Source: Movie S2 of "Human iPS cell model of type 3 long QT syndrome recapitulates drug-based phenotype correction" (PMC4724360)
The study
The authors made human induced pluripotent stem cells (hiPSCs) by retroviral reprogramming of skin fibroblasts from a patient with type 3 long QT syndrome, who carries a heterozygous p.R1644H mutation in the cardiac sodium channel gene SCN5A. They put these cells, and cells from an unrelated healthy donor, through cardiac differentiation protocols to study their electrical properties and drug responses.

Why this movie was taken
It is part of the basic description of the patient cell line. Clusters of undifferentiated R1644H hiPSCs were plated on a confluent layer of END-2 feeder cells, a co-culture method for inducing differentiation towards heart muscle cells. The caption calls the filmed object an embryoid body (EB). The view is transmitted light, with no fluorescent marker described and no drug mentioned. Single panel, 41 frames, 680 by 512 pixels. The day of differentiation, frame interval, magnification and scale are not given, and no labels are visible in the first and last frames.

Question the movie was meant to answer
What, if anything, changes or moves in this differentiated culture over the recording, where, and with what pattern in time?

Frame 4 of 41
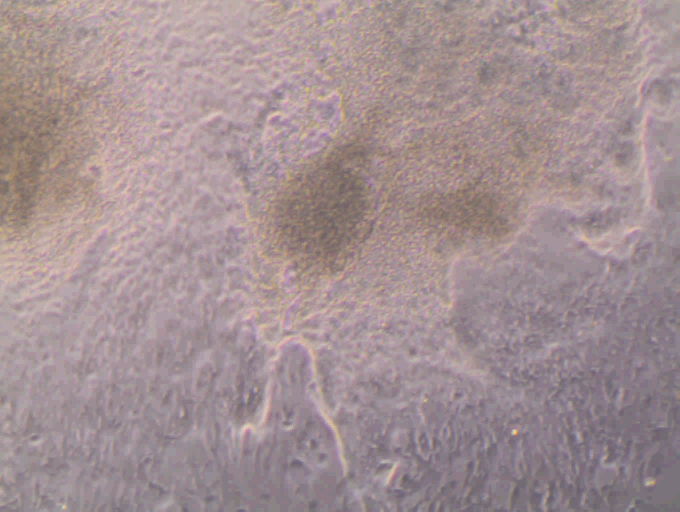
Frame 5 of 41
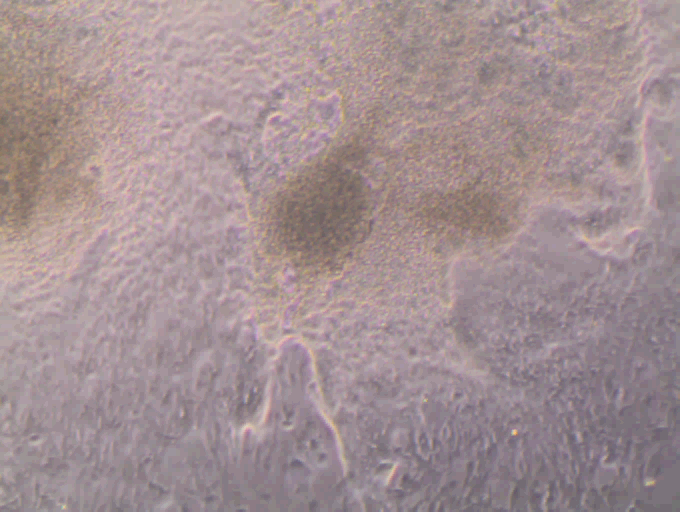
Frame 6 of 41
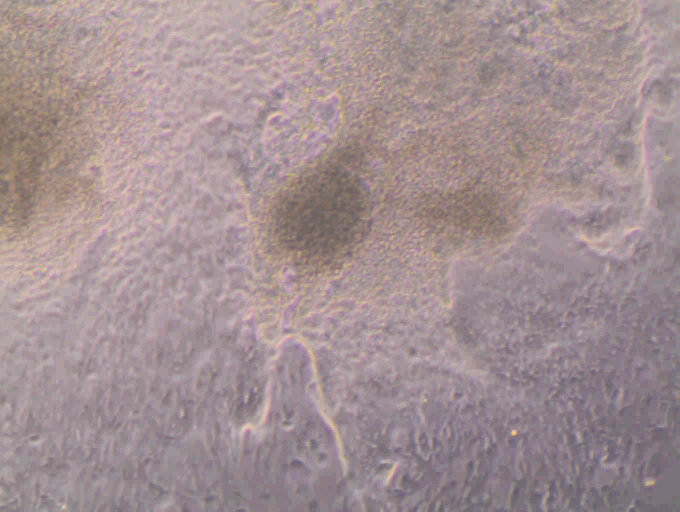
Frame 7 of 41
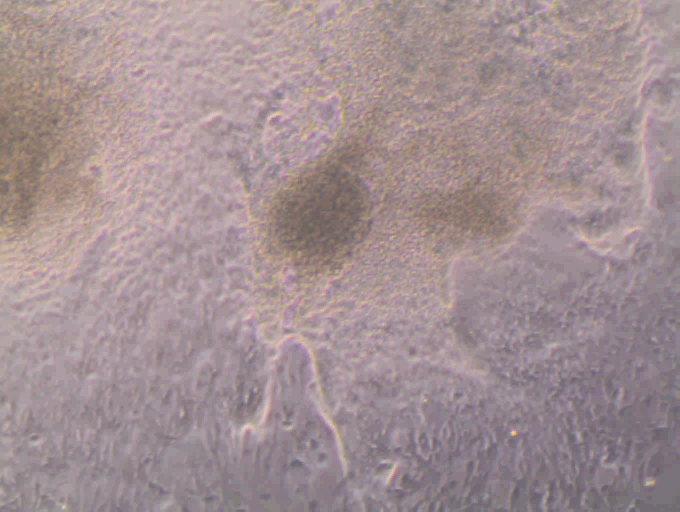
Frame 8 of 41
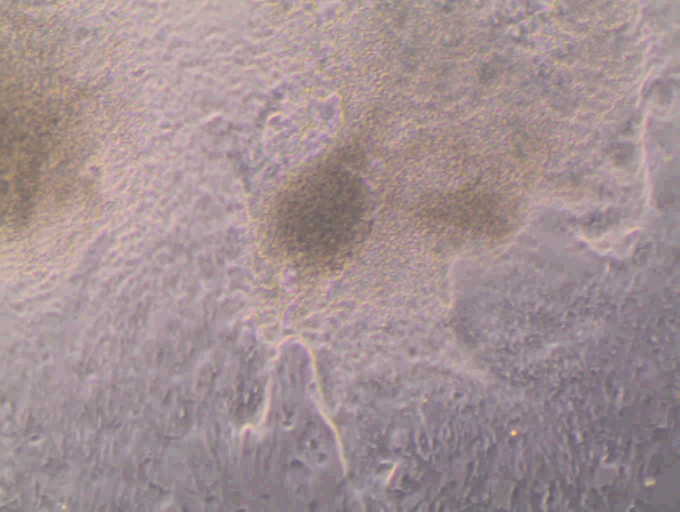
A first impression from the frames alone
A strip on the mound's outer side stirs with the far sheet, one interval before the mound core, in both beats. Seen: in frames 4 and 25 the far end of the outgrowth sheet shortens abruptly. In the same frames the strip on the opposite side of the still-resting mound begins a much smaller shift. The mound follows in frames 5 and 26, with its outer flank most advanced and the margin facing the neighbouring patch later. Inference: a pull passed from the far sheet through an unmoved mound is hard to accept, because the intervening mound should move at least as much. The impulse may therefore reach the mound from its outer side, by a route around the cyst-like area or from a separate pacemaker that also drives the far sheet. A simple straight wave from far sheet to mound does not predict this. The strip's movement is small and one frame interval is coarse, so an early sub-frame start of the mound's own flank is a serious alternative.

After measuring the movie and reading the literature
Mound's outer edge contracts before its core
In both recorded beats of one dish of patient heart cells, a strip at the outer edge of a central mound shortens about one frame before the mound's core, just after a distant patch has begun to contract; how the two places are linked was not tested.

Untested first: the movie shows mechanics, not voltage. It has two beats, no frame rate and no scale. The route of excitation, the pacemaker site and any link between the two contracting places cannot be decided from it.

What is seen, in 2 of 2 beats of one culture: a sheet at the upper right contracts, a strip on the opposite, outer side of a dark mound moves in the same frame, and the mound's core follows in the next. The strip moves about 0.3 px, ten times the largest quiet-frame movement, with nearly the same pattern in both beats (r = 0.92). The core is then at 2-3% of its next-frame motion, which excludes frame blending; strip and core share image rows, so read-out order cannot explain the lag.

Is the strip contracting or being dragged? Its upper end shortens by 1.3 and 2.0%, in four analysis settings; quiet frames stay within 0.2% and the lowest background box is -0.42%. It moves away from both the core and the far sheet, whereas the far sheet's own pull points up-right and fades before the right core. So the upper end is actively contracting. The rest of the strip mostly moves without shortening.

Three corrections to the first reader. The far sheet is already at 11-19% of its peak one frame earlier, so it leads the strip. The mound is not wholly at rest: its left half has begun to move, its right half has not. And the late side is top as well as right.

Together these favour an ordinary sweep entering the mound at its upper-left fringe, which is the reader's own serious alternative. I put active early contraction at 0.85 and entry from that side at 0.65. The tissue between far sheet and mound shows no shortening in either beat, so a visible wave straight through it is not supported. Silent conduction, a roundabout route, an outside driver and an entrained second pacemaker all remain. A lag change of 0.1-0.25 frame between beats is only a hint.

In the patient-line body of S1 one edge moves early in 4 of 4 beats, though the bottom moves slightly too; the two control movies show graded onsets. None has two separate areas.

The paper uses the movie only to show beating; all its figures and supplements were opened and none maps contraction. Delayed coupling through non-muscle cells and contraction starting at the excited site are known. This is a real but ordinary example, of modest interest.

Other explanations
Rivals about the mound:
1. Mound's own flank starting earlier within the sampling interval. Compatible with, and not separable from, the best explanation; the early left core favours it. It makes the strip an ordinary entry point of one sweep. About 0.65, the same probability as above.
2. Passive movement of the strip. For: its lower two thirds move with little strain. Against: upper-end shortening, direction, resting right core. For the upper end <0.05; for the lower strip likely.
3. Shutter order, frame blending, compression, flicker, drift. Strip and core share image rows; next-frame leakage in the core <=3%; quiet nulls about ten times smaller. <0.03.

Rivals about the link between far sheet and mound, untested, exclusive, summing to 1:
4. Far sheet (or tissue just beyond it) drives the mound by a route round it, or through feeder or other non-contractile cells: 0.35. For: the far sheet moves first.
5. Direct but mechanically silent conduction through neighbour and mid-sheet: 0.2. Against: the near margin is not first.
6. Common driver outside the view: 0.2.
7. Separate pacemaker near the strip, entrained with the far sheet: 0.2. For: beat 2 against beat 1 gives far sheet +0.08 +/- 0.007 frame and lower far sheet +0.07 +/- 0.03 (later), strip -0.18 +/- 0.02 and core -0.04 +/- 0.01 (earlier). Against: n = 2, blocks not independent, strip trace altered by core pull.
8. Chance near-coincidence in two beats: 0.05.

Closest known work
Nearest opened: PMC3123623 (passages). Cardiomyocytes joined through fibroblasts beat in synchrony with delays from below 0.1 ms (direct) to 11 ms (two fibroblasts), sometimes losing synchrony. Same: contracting units linked with delay through non-muscle cells. Differs: single-cell chip with electrodes. Here such a link is only a hypothesis.

Others opened by passages:
- PMC7511828: motion vectors in hiPSC-cardiomyocyte sheets; contraction starts at the stimulated site and passive stretch is discussed. Same logic; uniform sheet.
- PMC4700458: hESC-cardiomyocyte clusters activate smoothly, typically under 15 ms. Frame time here is unknown, so the lag cannot be compared.
- PMC8178324: clusters synchronise; no spread within a cluster in the passages read. It cites Igelmund 1999 on propagation failures (title only, not opened).
- PMC5644063: END-2 derived pacemaker clusters drive rat myocytes; no onset map in the passages read.
- PMC3396384: not informative.

Left as new: only this arrangement in one END-2 culture, a mound whose early fringe lies opposite an earlier contracting patch.

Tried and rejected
- Whole-movie rest reference: rejected for slow drift.
- Passive pull, blending, shutter order and flicker as the source of upper-strip shortening: rejected.
- "The whole strip contracts": rejected; only the upper end does in both beats.
- "The mound is fully at rest": narrowed; the left core has begun slightly.
- "Near margin uniquely late": narrowed; the top edge is equally late.
- Movement near x 150, y 240 and a speck near x 515, y 430, beat 1 only: treated as debris.
- S1 onset map too sparse; replaced by regional displacement.
- Conduction speed: not attempted. Beat-to-beat lag change: a hint only, n = 2.

